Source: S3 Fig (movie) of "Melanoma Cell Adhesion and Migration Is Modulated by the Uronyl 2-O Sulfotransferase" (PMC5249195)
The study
The authors use shRNA to knock down Ust, which adds 2-O sulfate to chondroitin/dermatan sulfate chains, in B16V mouse melanoma cells, and test what this does to adhesion, migration and metastasis.

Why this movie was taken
It is the control of a pair; the companion movie shows a Ust knock-down clone. Primary C57BL/6 mouse skin fibroblasts were grown for 10 days with ascorbate-2-phosphate to lay down a collagen-rich 3D matrix, then serum-starved for 24 h. Control B16V cells, detached with trypsin/EDTA, were added on top in serum-free medium, and single cells were tracked. B16V cells contain melanin. No fluorescent marker is described; the grey image looks like phase contrast, though the paper does not say. Single panel, one frame every 5 min for 2 h. No clock or scale bar is visible; time between adding the cells and the first frame is not given.

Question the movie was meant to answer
How do control melanoma cells behave on a fibroblast-made matrix over 2 h, and do they move, how far and how fast?

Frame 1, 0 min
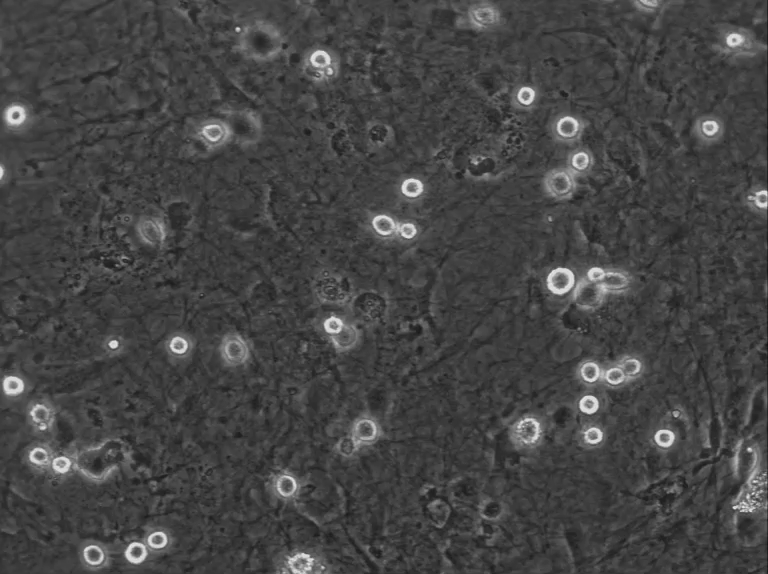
Two cell types meet here. Skin fibroblasts have spent ten days building the bed, with ascorbate supporting the collagen hydroxylation needed for stable fibres, and the B16V melanoma cells have just been placed on it. To move, a melanoma cell must grip the matrix through integrins, push out actin-driven protrusions and pull its body along by actomyosin contraction. Chondroitin/dermatan sulfate proteoglycans on its surface can modify that grip, and Ust adds 2-O sulfates to their chains. These control cells should keep normal Ust, so their movement sets the baseline for the knock-down.

At the start most melanoma cells are probably only loosely attached: they are still round, tall enough to give bright phase rims, and sit singly or in small groups on a dense, faintly fibrous layer. Trypsin has removed contacts and some surface proteins, which would explain the rounding. A few cells are dimmer, broader or elongated, including those in the cluster beside the largest round cell, so some have probably begun to flatten, although unlabelled fibroblasts could look similar. A few granular, rough-edged cells may be blebbing or dying. Dark granules could be melanin or debris. One frame cannot show motility; displacement relative to the fixed matrix texture will.

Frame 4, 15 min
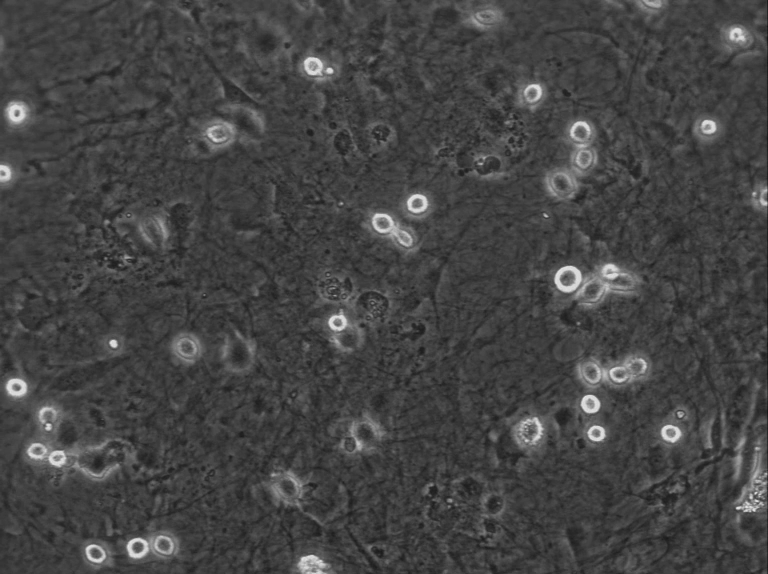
The melanoma cells are moving from sitting on the matrix to gripping it, each on its own schedule. The broad cell beside a smaller round one flattens within the first 5 min and becomes a dim teardrop. Its neighbour then loses its bright rim and widens by 10 min, as do two cells lower in the field, one with a ragged edge. This speed suggests that integrin contacts and actin-driven protrusion at the margins are pulling the cells down. These spreading cells support the earlier idea that the dimmer, broader cells include flattening melanoma cells.

Displacement is still modest. In the central pair, the smaller cell elongates and pivots about its partner, as if they are attached. The lone round cell above them shifts by somewhat less than its diameter, more than the slight drift of the matrix texture, yet stays tall and bright. It may be crawling on a small contact or being passively nudged while weakly attached. Many other cells remain round, so spreading is not yet synchronous.

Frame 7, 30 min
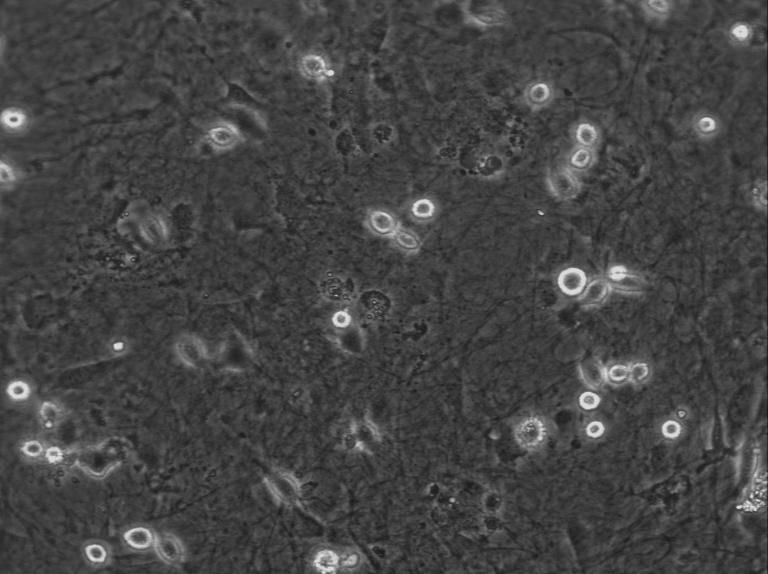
Adhesion is now turning into polarity: cells that have gripped the matrix are spreading unevenly instead of simply flattening. The ragged-edged cell low in the field draws out into a spindle by 25 min, roughly along a neighbouring dark strand, so it may be following matrix fibres. The round cell beside the teardrop loses its tall profile by 25 min, and the teardrop becomes more angular. The lowest cell of the upper trio and one of the bottom pair also flatten. Actin-driven protrusion anchored by integrins probably underlies this; some adhesions strengthen while other edges stay weak.

Translocation still lags behind. The central pair lengthens in place, and the lone round cell above it shifts only about a quarter of its diameter. The largest cell stays round. One small cell at the lower left turns rough-edged by 20 min, perhaps blebbing as its cortex contracts before firm spreading, although early death would look similar.

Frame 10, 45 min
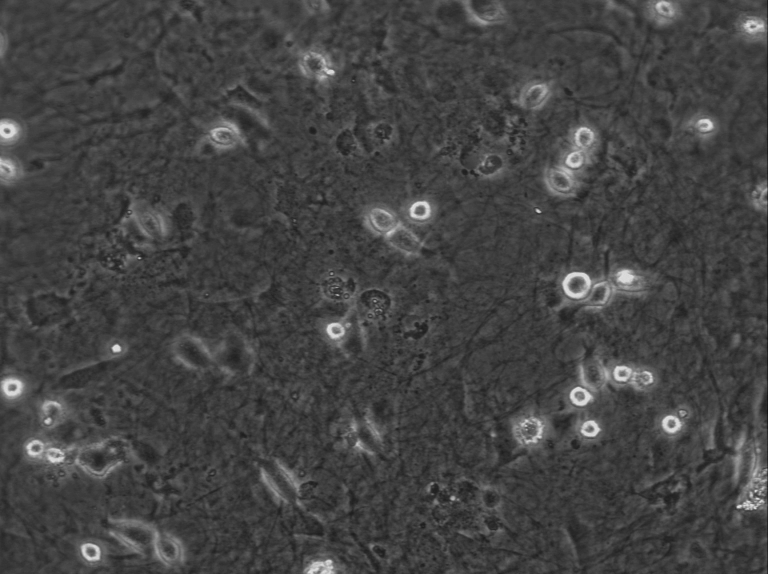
Spreading is recruiting more melanoma cells, and those that grip first are now pulling out along an axis. In the central pair, the smaller cell widens away from its partner by 40 min and ends in a sharp corner, while the partner dims and becomes angular. The tall cell of the bottom pair changes most: it loses height steadily from 30 min and ends as a dim, pointed shape at 45 min, so even a fast spreader needs about 15 min. The isolated cell above and left of the upper trio draws out into a dim, pointed oval. Taut edges and corners suggest actomyosin tension between a few stronger adhesions.

Spreading is also reversible: the lowest trio cell, flattened earlier, rounds up partly and regains its rim, and the middle cell, which had lost height by 15 min, becomes compact and bright again, probably because contraction outpaced adhesion.

Net displacement mostly remains below one cell diameter. The small round cell beneath the granular pair shifts about two-thirds of its diameter without flattening, well beyond matrix drift; weak adhesion, crawling or a tug from its dim neighbour could explain this. The largest cell remains round.

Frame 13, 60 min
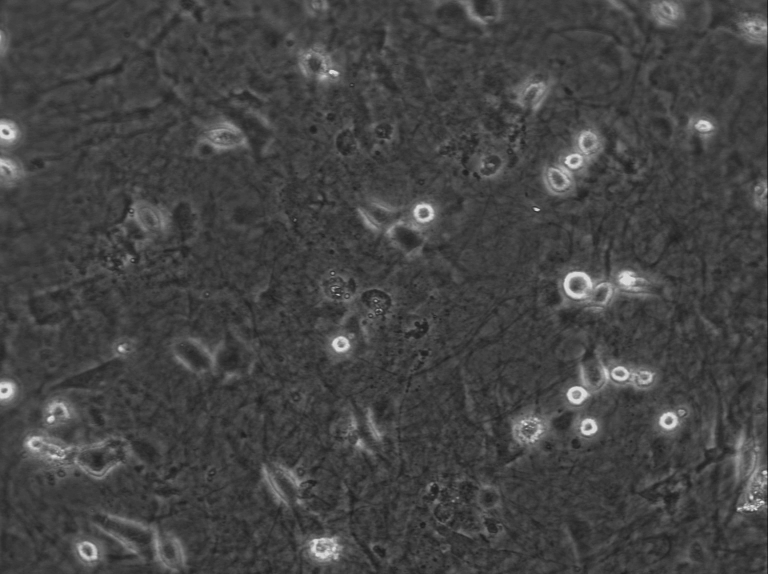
More melanoma cells pass from loose contact to firm spreading, and the central pair shows it best. The smaller partner darkens into a thin, cornered plate by 55 min. The other loses its tall oval profile over the same 10 min and becomes a dim wedge pointing away from its neighbour. Probably integrin contacts now resist actomyosin tension at several points. The cell above the trio lengthens further, and the trio's top cell loses some height. The lowest trio cell stays thick-rimmed, so its earlier rounding persists. In the upper left, a dark, already flat cell beside an eye-shaped one sends out a pointed process; it may be melanoma or fibroblast.

The small round cell beneath the granular pair moves about four-fifths of a diameter more, with its largest step before 50 min. It slides down the flank of its dim neighbour, which is itself stretched toward the granular pair, so it may be crawling over or being carried by that neighbour as much as gripping the matrix.

The rough cell at the bottom edge jumps inward in one step before 50 min, and its outline smooths and roughens again; so large a jump without flattening suggests loose attachment, with or without blebbing. The small pair at the lower left merges into one ragged outline. The largest cell still has not spread.

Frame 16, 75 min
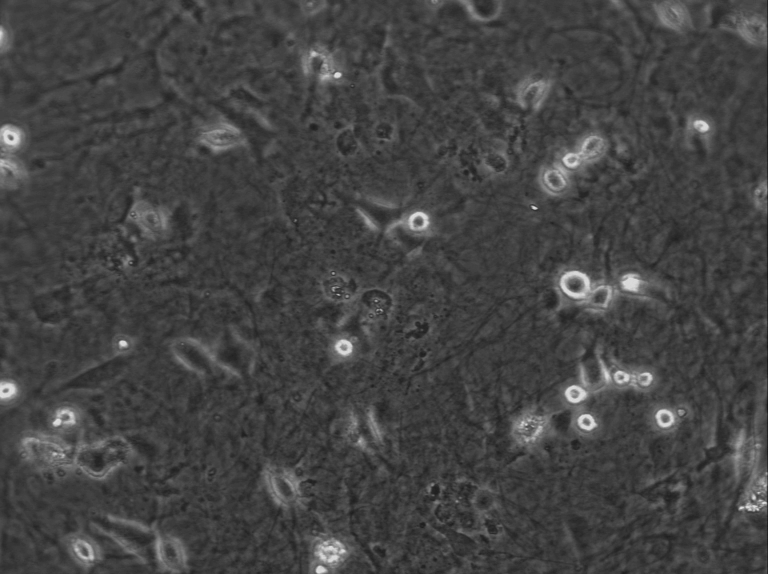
Cells with very different surfaces are now crossing into firm spreading, though adhesion remains reversible. The trio's top cell widens into a dim, broader form by 70 min, and the tall cell in the upper right corner collapses into a thin one by 65 min. The granular, rough-edged cell left of the lower group only begins to loosen: its margin broadens slightly while its granular rim persists. The elongated cell beside the lower round cells lengthens its straight, taut edges, probably under actomyosin tension between adhesions, and its small round neighbour in the same row puts out a thin process by 75 min.

Contraction still wins elsewhere: the low spindle shortens into an oval between 70 and 75 min, and a rough-edged cell in the lower group becomes rounder and smoother.

The lone round cell travels almost half a diameter toward the flattened central pair, mostly late, and reaches the margin of the thin plate while staying tall. It may be crawling on a small contact or being pulled. The round cell beneath the granular pair slows to about a quarter-diameter shift. The largest cell remains round; the dark, thin margin beside it is more likely a neighbour than a first lamella, since dark flat patches have lain there from early in the recording.

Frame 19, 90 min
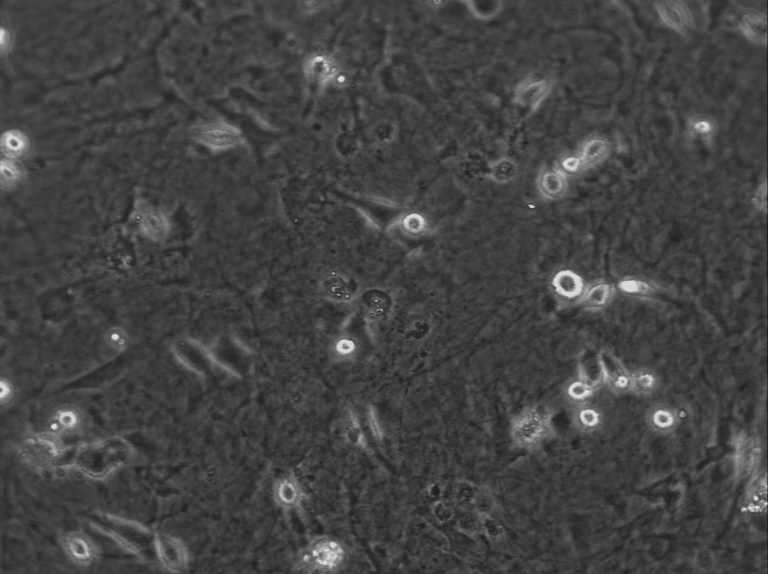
The spreading cells are now polarising, with one side extending while the rest stays anchored. In the central pair, the wedge-shaped partner sends a tapering process away from the lone round cell, mostly by 85 min. The bright cell in the largest cell's cluster stretches into a spindle over the same period, probably as actin-driven protrusion gains new matrix adhesions, although its long tail could belong to the dim, elongated cell it overlaps. The granular cell left of the lower group now loses its compact outline and flattens unevenly, mostly after 80 min, so its rough surface was not a sign of early death.

Adhesion is still reversible. The low cell that had shortened to an oval rounds up, most visibly between 80 and 85 min, so contraction probably broke or drew in its weaker adhesions. Thin dark strands already ran below it while it was a spindle; two broader dark bands now appear there, perhaps retraction tails or part of an underlying flat cell.

The largest cell moves about a quarter-diameter, undoing part of a slow earlier shift the other way, and its rim becomes scalloped by 85 min, suggesting cortical blebbing without flattening. The dark margin below it probably belongs to its neighbour.

Travel remains short and intermittent. A dark, granular cell left of the trio moves about half a diameter by 80 min, then stops, while the round cell beneath the granular pair has stalled.

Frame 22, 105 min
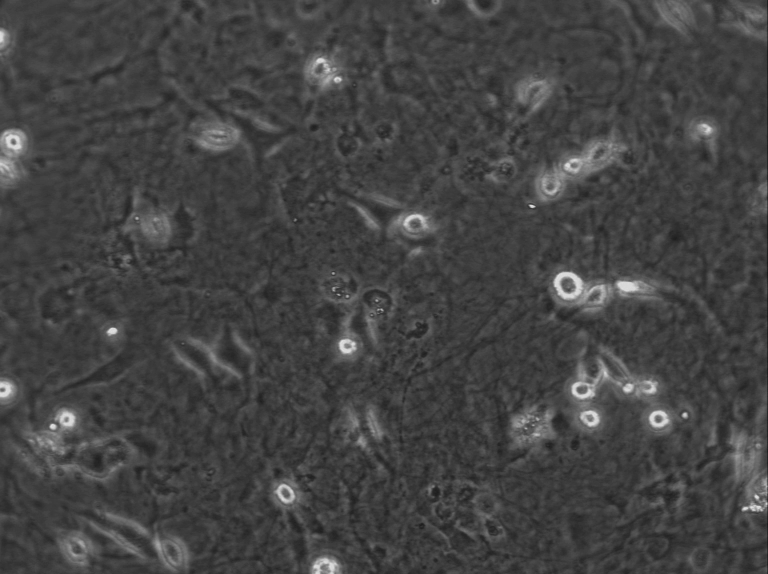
Firm spreading is reaching cells that had held out, while travel stays short and can reverse. The round cell left of the bottom pair loses height and becomes dim and broad. In the row above the lower round cells, the middle small cell dwindles to a bright bead against its rough neighbour while a thin spindle, running from it to the tip of the straight-edged cell, broadens; the cell is probably emptying its rounded body into that spindle as adhesions form along it. In the upper trio the top cell grows more angular and the middle one loses some brightness, but both it and the lowest cell stay compact. The lone round cell gains a pale skirt by 100 min, probably its first lamella, though the plate beneath it could contribute.

The rough cell at the bottom edge moves back outward by about half a diameter between 90 and 95 min, then smooths by 100 min, suggesting weak anchorage. The low contracted cell becomes still brighter and more compact, while the dark bands below it lengthen and join into one. That does not fit retraction fibres, which should fade; a flat process or an underlying flat cell is more likely. The largest cell keeps its scalloped rim without spreading, and the round cell beneath the granular pair becomes lobed in place, so surface activity alone does not guarantee adhesion.

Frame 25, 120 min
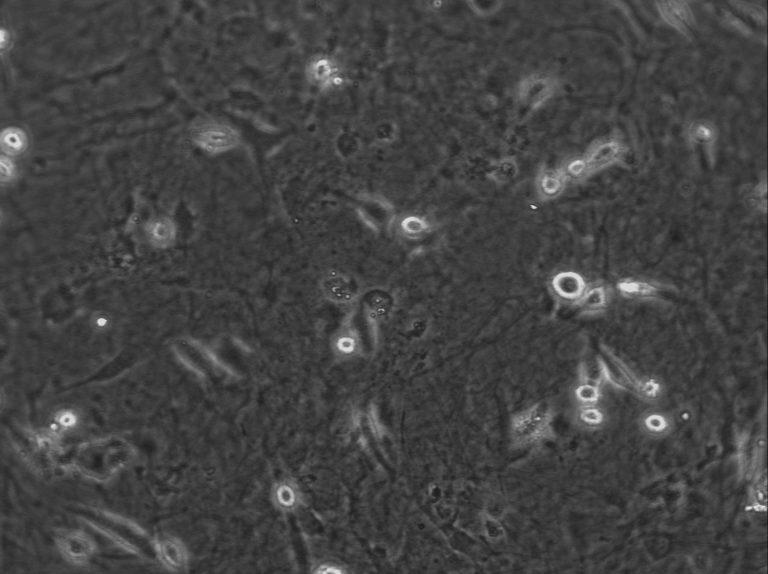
Adhesion and contraction remain unsettled as the recording ends, with some cells gaining matrix contact while others withdraw. In the row above the lower round cells, the small cell's bright bead is gone by 115 min and a long, flat spindle lies in its place, so the cell has probably finished converting from round to spread. The granular cell left of the lower group spreads on, gaining taut corners, the cell left of the bottom pair flattens further, and the wedge-shaped cell beside the lone round one widens by 115 min. The lone cell itself turns oval and slightly pointed, perhaps starting to spread.

Withdrawal continues elsewhere. The broad, dim cell at far left draws in from an oval to a compact, thick-ringed shape by 115 min; contraction is likely, though its identity and a mitotic entry remain open. The lowest trio cell tightens into a smaller, brighter ring. The low contracted cell stays round above its persistent dark band. The largest cell's scalloped rim smooths by 115 min without spreading.

Over two hours, most control cells change shape far more than position: the usual net travel is about three-quarters of a round cell's diameter, in brief bouts, and only the lone central cell and the trio's top cell approach two. Without a scale bar, I cannot give an exact speed.

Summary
Melanoma cells settling on a fibroblast-made matrix must first grip it, probably through integrins, then balance actin-driven protrusion against actomyosin contraction. At 0 min most are round and tall. The first flatten within 5–15 min, and by 25–30 min some have become spindles or angular plates. The central pair flattens fully by 55–60 min, and one partner extends a long process by 85–90 min. Late spreaders include the granular cell left of the lower group, mostly after 80 min, the cell left of the bottom pair, and a small cell in the lower group that turns into a long spindle by 115 min. By the end roughly half of the initially tall cells have lost their bright rims.

Spreading is unsynchronised and reversible: the low spindle shortens by 75 min and is round by 90 min, two of the upper trio flatten and round up again, and the largest cell never spreads, despite a scalloped rim from about 85 min to 110 min. Contraction thus still overcomes adhesion in some cells. The trio's top cell travels about two diameters as the trio swings from upright to diagonal without changing its order, and the lone central cell nearly as far.

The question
The movie answers this partly. Control cells attach, flatten and polarise on the matrix, but translocate little. From 0 to 120 min, after allowing for a slow matrix drift of about a quarter-diameter, cells that began round are displaced by about three-quarters of a diameter at the median and by two at most, so net movement is up to roughly one diameter per hour, in bouts. B16 cells average about 15 µm across in suspension [PMC6470883], so if these are similar, the fastest net rate would be near 15 µm/h. True speed needs a scale bar. Passive shifts of loosely attached cells and spreading itself blur active migration. In the companion knock-down field, net displacement over two hours is similar by the same measure, but one field of each, with few cells, cannot test the effect of Ust.

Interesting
1. Spreading reverses. The low spindle at 60 min is round by 90 min and stays compact. Contraction may have outpaced adhesion, or the cell may be entering mitosis. The rounding is clear; the cause is uncertain. Imaging labelled paxillin and histone, with and without a ROCK inhibitor, would separate these.

2. A rough-edged cell can spread. The granular cell left of the lower group dims slowly from the start, is still compact at 75 min, and is broad with taut corners by 120 min. Blebbing may precede adhesion; the granules could also be melanin or vacuoles. I am fairly confident it spreads, less that it blebs. Membrane and actin labels plus a death dye would test this.

3. Neighbours align. The two cells left of centre lie parallel from about 75 min, and the low spindle, one of the bottom pair and the late spindle in the lower group lean much the same way, while the cell above the trio leans the other. In carcinoma cells, aligned fibres orient adhesions and traction [PMC5394287], so fibres may guide these cells too, or contact may orient them; confidence is low with so few cells. Second-harmonic imaging of collagen and measuring isolated cells' axes on the same fibres would tell.

